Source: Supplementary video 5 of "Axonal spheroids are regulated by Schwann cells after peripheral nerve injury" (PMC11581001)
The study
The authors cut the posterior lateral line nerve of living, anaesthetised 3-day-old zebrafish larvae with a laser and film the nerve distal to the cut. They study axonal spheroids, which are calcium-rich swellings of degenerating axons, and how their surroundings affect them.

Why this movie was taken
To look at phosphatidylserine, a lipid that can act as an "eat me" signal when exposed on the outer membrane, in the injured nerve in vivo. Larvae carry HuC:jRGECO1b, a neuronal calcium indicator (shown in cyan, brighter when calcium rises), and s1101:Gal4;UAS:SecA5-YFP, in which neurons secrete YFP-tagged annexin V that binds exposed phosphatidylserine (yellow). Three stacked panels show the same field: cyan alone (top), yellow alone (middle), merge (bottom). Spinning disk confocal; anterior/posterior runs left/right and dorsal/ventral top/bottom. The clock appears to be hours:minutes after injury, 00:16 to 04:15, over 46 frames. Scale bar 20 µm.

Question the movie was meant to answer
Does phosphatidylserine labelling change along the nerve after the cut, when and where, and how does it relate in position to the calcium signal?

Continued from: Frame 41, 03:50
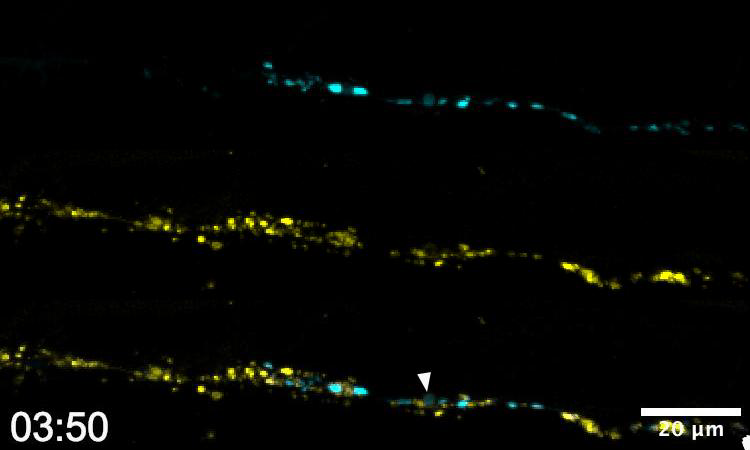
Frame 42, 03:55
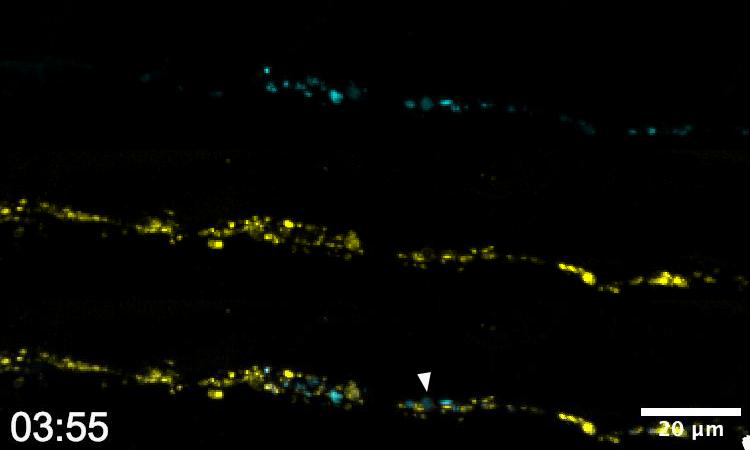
The newly formed fragments are already losing their calcium signal, unevenly, within five minutes of the late axon's breakup. Of the two brightest bodies in the mid-nerve cluster, the anterior one stays compact and bright, while the posterior one has almost gone. Many pieces farther back also dim, although annexin V stays sharp along the nerve. Loss this fast fits a failing membrane that leaks calcium or indicator, though calcium clearance could contribute, and no swelling is seen first.

The dim, rounded jRGECO1b body now visible at the cluster's rear edge is probably not the remains of that bright fragment. It fills the annexin V patch, where a similarly dim jRGECO1b signal already lay at 03:40, before the late axon lit up and outshone it. It therefore looks like an older spheroid that exposes phosphatidylserine while still holding some indicator.

Ventral to the anterior cluster, two annexin V beads become one bright body, suggesting debris is being gathered, perhaps by a phagocyte.

The arrowed spheroid keeps the same signal and faint ring as ten minutes earlier, so partial exposure need not bring rapid removal.

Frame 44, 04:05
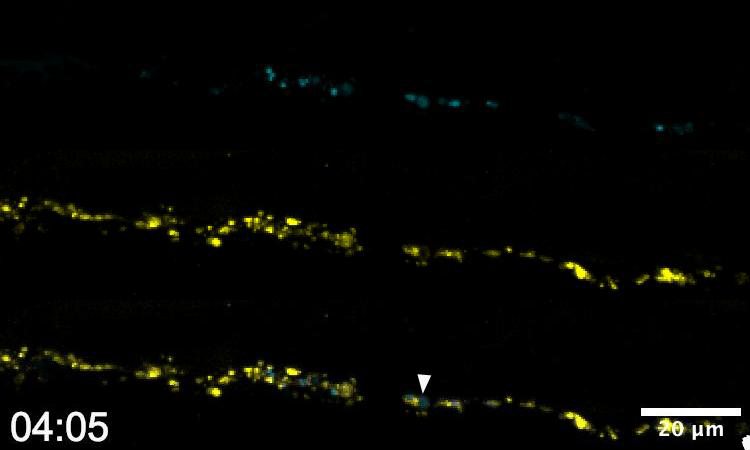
The fragments of the late axon keep losing their calcium signal, and the sealed-looking ones now follow. The bright compact body in the mid-nerve cluster, which I thought still held membrane and calcium, drops by about a third by 04:00 and then stays near that level, without broadening or gaining much annexin V. Annexin V remains sharp, so focus loss is unlikely. Leakage or calcium clearance could explain the fall, but swelling is not always visible first.

The older dim, rounded body behind it persists inside its annexin V patch. By 04:05 both have shifted about 1.5-2 µm anteriorly while more anterior beads stay nearly still. This shared movement favours phosphatidylserine on or attached to that body, rather than chance overlap.

The arrowed spheroid still holds its calcium signal at about the 03:40 level, but a jRGECO1b-positive neighbour now abuts its anterior side, where annexin V has become denser. Just behind, remaining fragments overlap label more closely, and one that carried little label at 03:50 lies within bright label by 04:00. This could be new exposure, but the label also contracts into separate beads, so regrouping of membrane already exposing phosphatidylserine is equally plausible.

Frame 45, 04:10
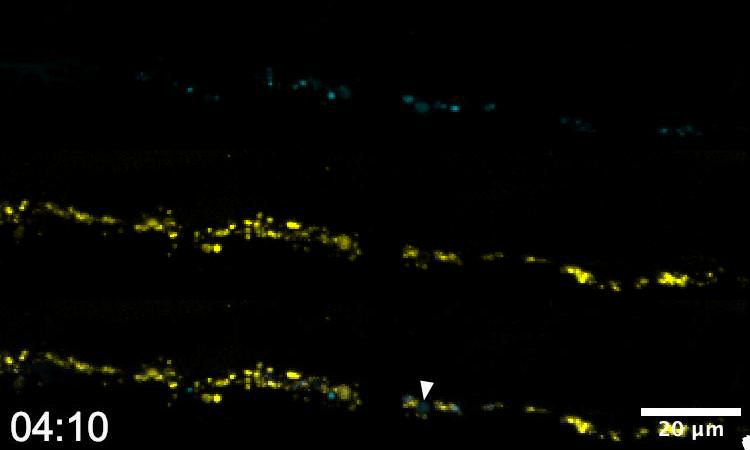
The axon debris changes little and remains a mixture of spheroids at different stages, with no new wave of phosphatidylserine exposure. The dim, swollen body at the rear of the mid-nerve cluster is still round and fills the same outline as its annexin V patch, though its calcium signal is slowly falling. Their continued match supports label on that body, either on its surface or inside through a leaky membrane.

The compact body just anterior to it holds its jRGECO1b level with little annexin V. Its drop at 04:00 was therefore not the start of complete leakage, and it probably still holds indicator.

The arrowed spheroid now begins to lose its calcium signal. After staying nearly level since 03:40, it falls by about a quarter in five minutes, keeping its round outline while its anterior neighbour separates from it, so their contact did not lead to fusion. Its faint annexin V ring is harder to see, so this fall comes without any build-up of exposed phosphatidylserine.

Ventral to the anterior cluster, the single annexin V body of 03:55 appears as two again, weakening my suggestion that a phagocyte was gathering debris there.

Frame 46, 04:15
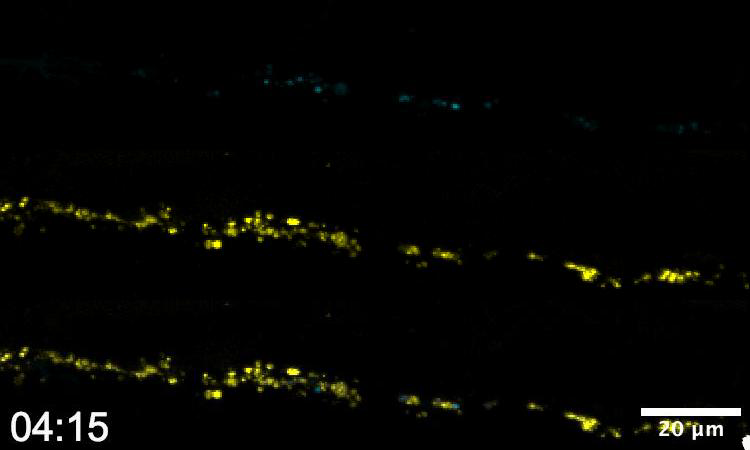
The arrowed spheroid has finally lost its calcium signal, within about ten minutes of its last steady level at 04:05. Its round jRGECO1b outline is gone by 04:15, while the neighbours on either side remain visible, so focus loss is an unlikely cause. Its faint annexin V ring goes with it, and only the small ventral bead remains at that place. Late rupture, dispersal or uptake would fit; here, signal loss is not followed by strong phosphatidylserine exposure.

In the mid-nerve cluster, the swollen body and its annexin V patch again shift together, slightly anteriorly, further supporting label on or attached to that body. The compact calcium-rich body beside it appears about 2.5 µm farther anterior, so the two are probably separate fragments.

The nerve ends as label-rich debris with little calcium signal. Some annexin V came before the large calcium surges, but about half was added in the 45 minutes after 02:10, mostly posteriorly. The mid-nerve stretch has since lost more than half of its label, probably through clearance or dispersal. Brightly calcium-loaded pieces carried little label, and rounded spheroids at most a faint ring or a patch.

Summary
Axons cut from their cell bodies degenerate after a delay. In zebrafish lateral line axons this lag is about three hours [PMC3780720], needs Sarm1, and ends with a calcium rise as the axons fragment [PMC6992705]; this movie shows only the calcium and membrane changes. At 00:16 the bundle was continuous and low in calcium, and annexin V marked only scattered puncta. Phosphatidylserine label built up on the anterior stretch by 00:46-01:16 and covered nearly the whole visible nerve by 01:35, after a 19-minute filming gap.

Calcium then rose in the axons, apparently in turn. One line brightened by 01:50 and broke up by 01:55. Others lit up at 02:05-02:10 and split into calcium-rich bodies by 02:20. Annexin V on the posterior nerve then tripled by about 02:55, while the bodies rounded into spheroids and lost their signal at different times. One spheroid outlined by a faint annexin V ring kept its calcium signal until after 04:05. A late axon surged at 03:45 and fragmented by 03:50. By 04:15 the nerve was beaded, label-rich debris with little calcium signal.

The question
Largely answered for the nerve as a whole. Annexin V labelling increases in two phases. The first, strongest anteriorly, precedes the large calcium surges; the jump between 01:16 and 01:35 was unfilmed and may include refocusing. The second follows the surge of 02:05-02:15: total label about doubles and posterior label triples by 02:55, half of that by about 02:30. It then plateaus, and the mid-nerve loses over half of its label by 04:15.

The two signals share the nerve but seldom coincide. The axons brightest in calcium at 02:05 carry almost no label. By 02:45-03:00 most remaining calcium-bright area overlaps it, only weakly more than crowding would give. Some spheroids have a faint ring (02:55-04:05), and one dim body and its label persist and move together (02:55-04:15). The movie cannot show whether label sits on the spheroid or on a cell wrapped around it, and it has no uncut control.

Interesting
1. Phosphatidylserine exposure has an early phase without large calcium rises and a later one 10-45 minutes after overload. In cultured mouse sensory axons, chelating external calcium stops fragmentation but not exposure, and blocking mitochondrial ATP synthesis exposes it [PMC6214901]. The order is fairly secure; the mechanism here is a guess. Chelating axonal calcium, with an uncut control, would test which phase depends on it.

2. Neighbouring axons probably overload at very different times, about 02:05 versus 03:45. The late one breaks along about 95 µm within five minutes, without a clear rise in total label by 04:15. Sparse labelling of single axons, imaged every few seconds with and without SARM1 or calpain inhibition, would show what sets the delay and whether a fast wave is hidden.

3. Slight exposure does not doom a spheroid: the ringed one lasted over an hour, while others vanished within minutes. Some labelled bodies move independently (03:05-03:25), and in another movie of this study spheroids move into Schwann cells. Whether that happens here is a guess. Membrane markers for axons, Schwann cells and macrophages, with each cell type removed, would test it.

